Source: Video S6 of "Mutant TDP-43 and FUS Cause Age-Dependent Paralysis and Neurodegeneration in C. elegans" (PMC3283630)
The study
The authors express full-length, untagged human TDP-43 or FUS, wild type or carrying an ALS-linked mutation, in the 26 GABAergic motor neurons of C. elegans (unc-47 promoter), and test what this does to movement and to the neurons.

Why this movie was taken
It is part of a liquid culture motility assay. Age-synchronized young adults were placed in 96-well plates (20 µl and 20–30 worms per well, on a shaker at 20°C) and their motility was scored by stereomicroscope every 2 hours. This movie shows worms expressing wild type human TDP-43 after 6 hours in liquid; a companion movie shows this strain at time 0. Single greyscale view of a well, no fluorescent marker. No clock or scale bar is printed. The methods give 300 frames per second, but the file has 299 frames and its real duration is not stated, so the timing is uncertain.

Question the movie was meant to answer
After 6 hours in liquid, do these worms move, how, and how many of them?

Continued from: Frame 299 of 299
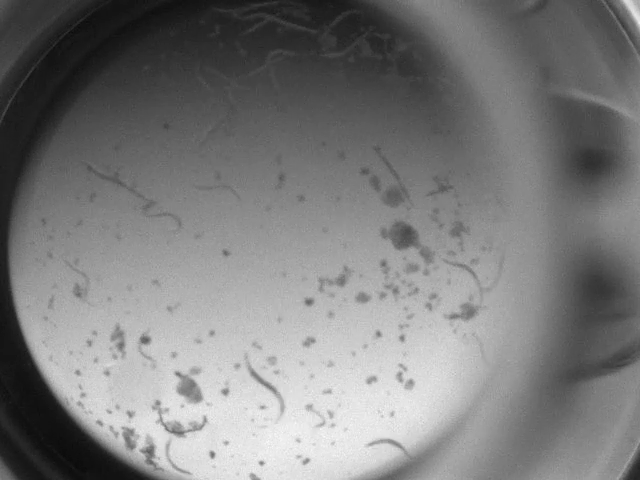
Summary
These worms swim by alternating dorsal and ventral body wall muscle contraction: cholinergic motor neurons shorten one side while GABAergic D-type neurons relax the other. Wild type human TDP-43 is expressed in all 26 GABAergic neurons, so this movie probes their output only indirectly. After 6 hours in liquid the circuit still cycles. From about frame 10 the central worm sends bends from its leading end to the other end in about four frames, repeating full strokes every 12-15 frames, about 2 per second if playback is near 30 frames per second, which is a guess. The companion movies of this strain at time 0 and of non-transgenic worms at 6 hours show the same 14-15-frame rhythm. The rhythm is intermittent: the central worm nearly straightens around frames 52-60, 100-108, 154-169, 219-228 and 271-278, returning to full strokes each time, and the bright-edge worm does so around 66-71, 153-164, 237-250 and 284-291. A few animals stay weak or slow, including one against a small clump throughout and a dark, debris-laden body that barely flexes after about frame 140. Swimming continues to frame 299.

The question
Yes: most trackable worms move, by rhythmic two-sided swimming rather than twitching or coiling on one side. Frames 10-125 show this first, and frames 170-299 show that it continues, with travelling bends in the central worm. Of roughly ten to twelve animals I could follow, two or three were nearly still or weak by the end. These numbers are approximate, because the group near the shaded wall overlaps and worms pass out of focus. Non-transgenic worms at 6 hours also include a few nearly still animals, whereas mutant TDP-43 worms at 6 hours mostly shift slowly in place without a detectable common rhythm. Alternation alone does not prove normal inhibition: worms lacking GABA still swim, but more slowly and with smaller bends [PMC7986531]. A rhythm like that of non-transgenic worms argues against a strong deficit in the swimmers, if the movies share a frame rate. A mild deficit, a true thrash rate and the fraction paralysed remain unmeasured.

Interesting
1. The central worm lapsed five times within the recording, at 48-65-frame spacing, and was also nearly straight for the first nine frames; the bright-edge worm lapsed too, mostly out of step. I am confident of the lapses, but not of their cause: reduced drive, co-contraction or a roll of the body could each straighten it. One non-transgenic worm at 6 hours straightened similarly for about 15 frames, so lapses are not specific to TDP-43. Their frequency across many animals, including unc-25 (GABA-deficient) worms, would show whether TDP-43 raises it.

2. The dark, debris-laden body unfolded until about frame 130, then held a U while a paler worm, attached to the same clump, swung freely. Its early movement may have been the paler worm pulling it, so it may be restrained, exhausted, more strongly affected by TDP-43, dead, or not a worm at all. Freeing it and prodding it, then staining its GABAergic neurons for TDP-43, could separate these.

3. The central worm moved about two body lengths between frames 1 and 299, led by the end where bends begin, while the large clumps stayed put, so its strokes probably produced propulsion rather than drift. Moderately sure. Measuring distance per stroke could reveal a mild GABAergic deficit that scoring worms as moving or not would miss.

